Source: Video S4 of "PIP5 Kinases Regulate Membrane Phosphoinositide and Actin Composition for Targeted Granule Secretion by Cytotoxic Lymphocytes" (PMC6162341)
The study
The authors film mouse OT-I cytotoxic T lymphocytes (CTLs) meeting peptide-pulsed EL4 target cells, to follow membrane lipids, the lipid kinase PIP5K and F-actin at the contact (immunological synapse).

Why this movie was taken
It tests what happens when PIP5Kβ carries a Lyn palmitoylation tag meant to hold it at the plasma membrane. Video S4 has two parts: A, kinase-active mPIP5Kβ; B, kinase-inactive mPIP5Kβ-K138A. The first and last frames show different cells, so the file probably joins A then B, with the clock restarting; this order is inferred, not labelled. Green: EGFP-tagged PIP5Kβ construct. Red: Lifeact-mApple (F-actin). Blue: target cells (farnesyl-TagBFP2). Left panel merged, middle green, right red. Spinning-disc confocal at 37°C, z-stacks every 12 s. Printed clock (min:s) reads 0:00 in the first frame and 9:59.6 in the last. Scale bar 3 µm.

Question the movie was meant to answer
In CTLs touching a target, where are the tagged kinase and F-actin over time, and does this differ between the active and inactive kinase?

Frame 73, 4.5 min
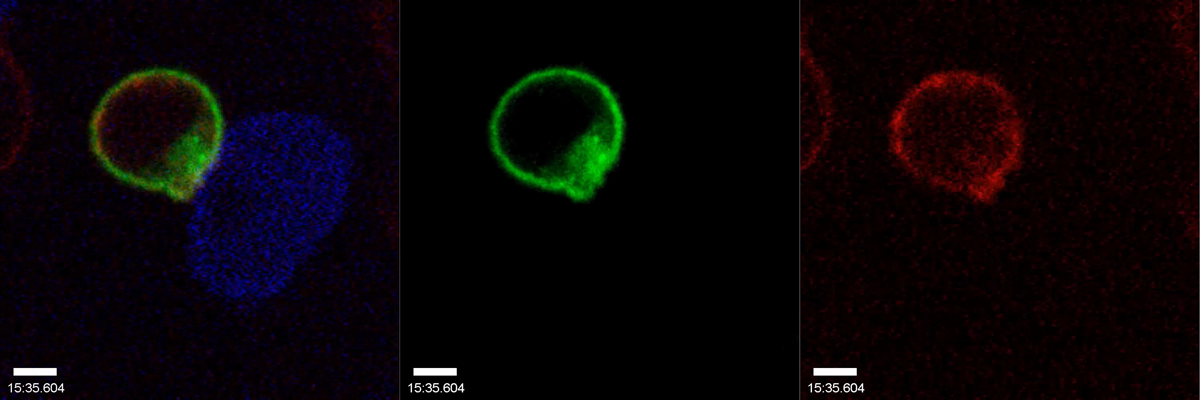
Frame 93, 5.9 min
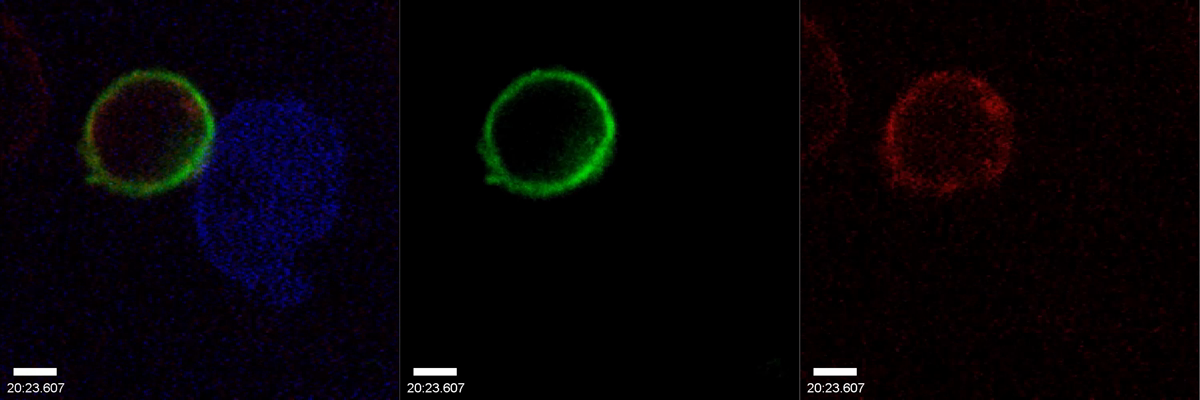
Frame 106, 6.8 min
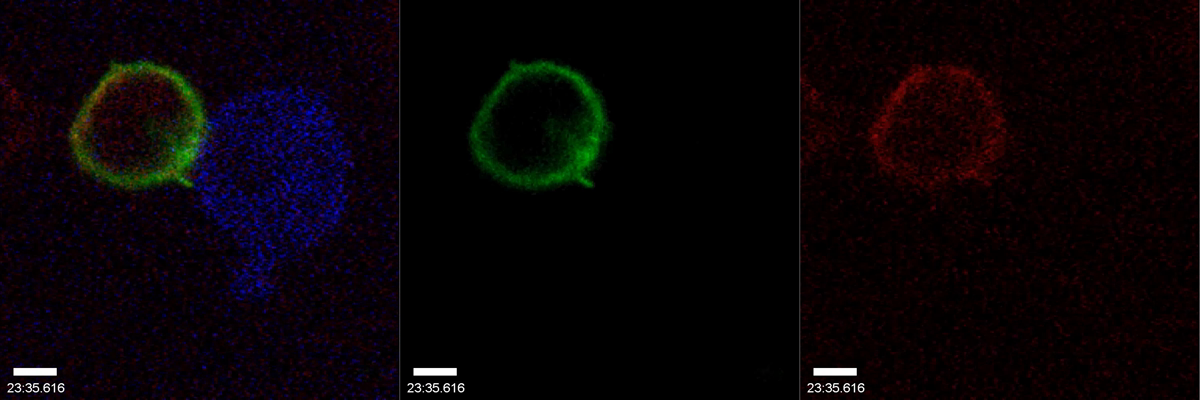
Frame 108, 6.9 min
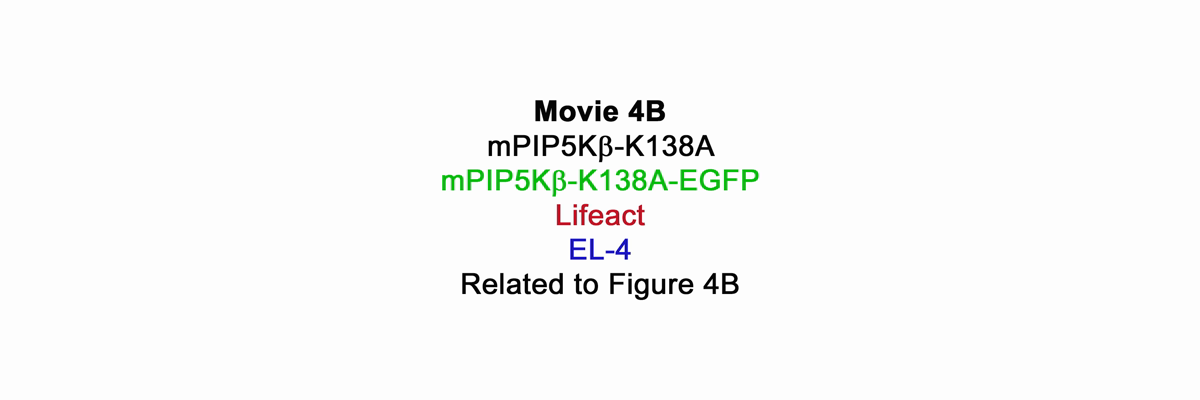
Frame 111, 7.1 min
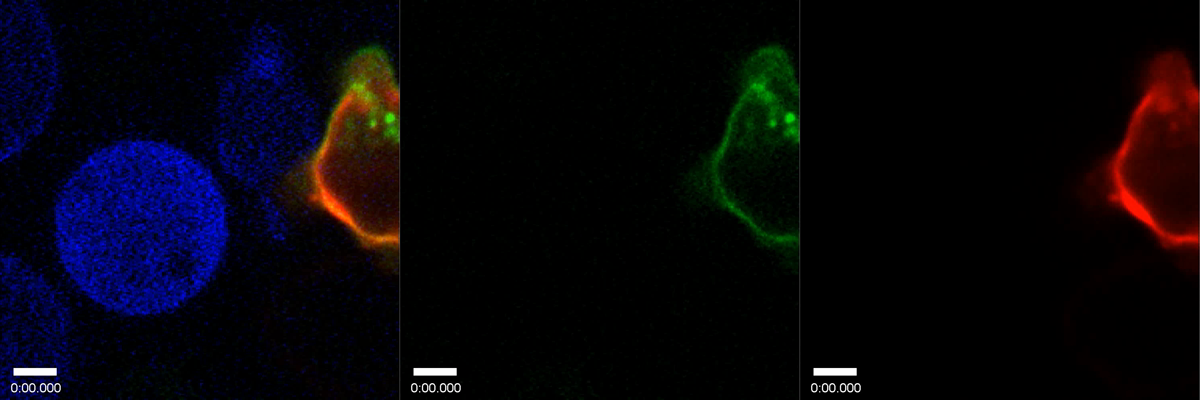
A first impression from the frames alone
Docked kinase pool thins as contact kinase rises and contact actin falls, suggesting delivery into the synapse. Seen: from about 17:36 to 20:24 contact Lifeact enrichment is lost, the compact internal pool becomes a haze, and tagged kinase at the target-facing membrane ends brighter than on the free membrane, reversing its early deficit. Inference: persistent actin may have held back fusion of endosomal or recycling membranes, and its loss let the pool empty into the contact. The notes treat pool thinning as tilt or dispersal, but the coincident membrane gain makes fusion worth testing. Against it, the pool partly reappears later, and the outline blurs, so focus could mimic both changes.

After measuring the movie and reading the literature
Kinase store fades without visibly feeding the contact
In one killer T cell, an internal store of a membrane-tagged lipid kinase fades by half just as actin leaves the target contact, but little of the lost signal appears at the contact in the imaged slice, so the store more likely moved out of that slice than fused there.

The deciding tests, a z-stack sum and a fusion reporter, cannot be run on this file. What follows is one event in one cell, in one confocal slice.

The cell is a cytotoxic T cell carrying active PIP5Kβ with a Lyn membrane tag. For 17 minutes it sits against its target with actin enriched at the contact and a bright internal kinase pool behind it. The first reader saw the pool fade and the contact brighten as actin fell, and proposed fusion into the synapse.

Two of the three changes are real in the slice. Contact Lifeact drops from 100 to 37 within two minutes while the free cortex stays level. The pool halves: -103 units after bleach correction, -119 to -88. Half-falls are one image apart, actin first, although a first pool step comes before actin loss.

The third is a ratio effect. Contact peak is 177, 176 and 177 before, during and after. Contact/free rises from the first frame and passed parity within about six minutes, mainly because free membrane dims.

The budget weighs against local transfer. The contact gains 8 units [2, 13], above zero but small; the ring gains none; in-plane signal falls 14% beyond bleaching. The contact share is 3-14% at plausible bleach rates, more only if bleaching were far faster than fitted. Moving even a quarter of the lost signal to the contact gave 17-19% in test images; we see 7%.

Most missing signal therefore left the slice; how is inferred. Free-membrane edges widen from about 18.0 minutes as the pool falls, unevenly around the cell, which fits tilt or shape change. Against tilt, width and pool are unrelated after 19.5 minutes, and the pool recovers only about 11%. A slight interior rise opposite the contact allows some dispersal. Fusion with fast spread over the surface is disfavoured, not excluded.

The one kinase-dead cell shows puncta near the contact without contact kinase exceeding free membrane. Two other movies, only viewed, lack this construct.

The paper reports that tagged kinase persists at the interface, actin depletion is rare (14%) and degranulation is lost. Its figures show the pool but do not follow it. The nearest known work, PMC4448150, already shows delivery and secretion where CTL actin is low, with TIRF. What is left is narrow: in this example cell for blocked actin depletion, contact actin enrichment is lost at about 18 minutes.

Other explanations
1. Dispersal of the pool through the cell in depth, perhaps linked to the actin change: about 20%. For: puncta blur to haze before vanishing; interior opposite the contact rises slightly, 14.9 to 19.2. Against: that is about 4% of the loss, and deep interior was unchanged at 19.5-21.3 min (1.5 to 1.4).
2. Local fusion into the contact (the reader's idea): about 9%. For: half-falls one image apart; contact gain +8 [2, 13]; contact profile sharpens to a membrane band. Against: the gain is well below the quarter-transfer control; raw contact is flat; contact resisted bleaching earlier too (slope -0.002/min at 5-12 min); pool step before actin loss; no fusion events resolved; no CD107a shift in Fig. 5B, which reports lytic granules and not recycling endosomes.
3. Fusion with fast spread over the whole surface: about 8%. Sphere geometry (inference) predicts a ring gain near 6%; observed -2% [-5, +1] at the fitted rate, 0 to +2% at 2.5-3%/min bleaching and +32 units at 4%/min. Disfavoured, not excluded.
4. Bleaching or uniform defocus alone: about 3%. Against: pool log slope -0.24/min against -0.02 to -0.03 for contact and ring.

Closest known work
Nearest: PMC4448150 (opened, passages read). CTL actin thins, then granules enter the TIRF field and fuse where actin is low (n=14 cells), and vesicular CD3ζ reaches the cSMAC with the centrosome. Same: actin loss before delivery. Differs: natural cargo, fusion seen by TIRF, minutes after contact.
PMC6255827 (opened, passages): PRL-1, an actin-regulating phosphatase, delivered to the synapse from a pericentriolar CD71/CD3ζ pool; Jurkat, TIRF; no late actin loss.
PMC6616304 (opened, review, passages): endosomal Lck, LAT and TCR recycle to the synapse.
PMC5524651 (opened, passages): Src and Fyn cycle through recycling endosome or Golgi to the plasma membrane in HeLa; makes an internal pool of a Lyn-tagged protein plausible.
PMC6470250 (opened, review, passages): PIP5K and actin leave the synapse; actin returns after delivery.
PMC5428707 (not opened; title and opening): Lyn moves from endomembranes to plasma membrane in MDCK cells.
Left as new: only that contact actin enrichment was lost at about 18 min in this one example cell; no transfer.

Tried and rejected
Contact means from a 9-px shell mix pool and membrane; replaced by peak, integrated and radial-profile measures. Bleaching and duplicate frames checked. Pool-actin coupling elsewhere in part A: step-to-step r=-0.01, detrended r=0.35. Sector edge widths and interior haze tested for tilt and dispersal: mixed support. First bleach sweep and part B run crashed, rerun in a check. The part B shell includes the actin rim, so its actin ratio is not a clearance measure. Searches in checks gave no closer match.

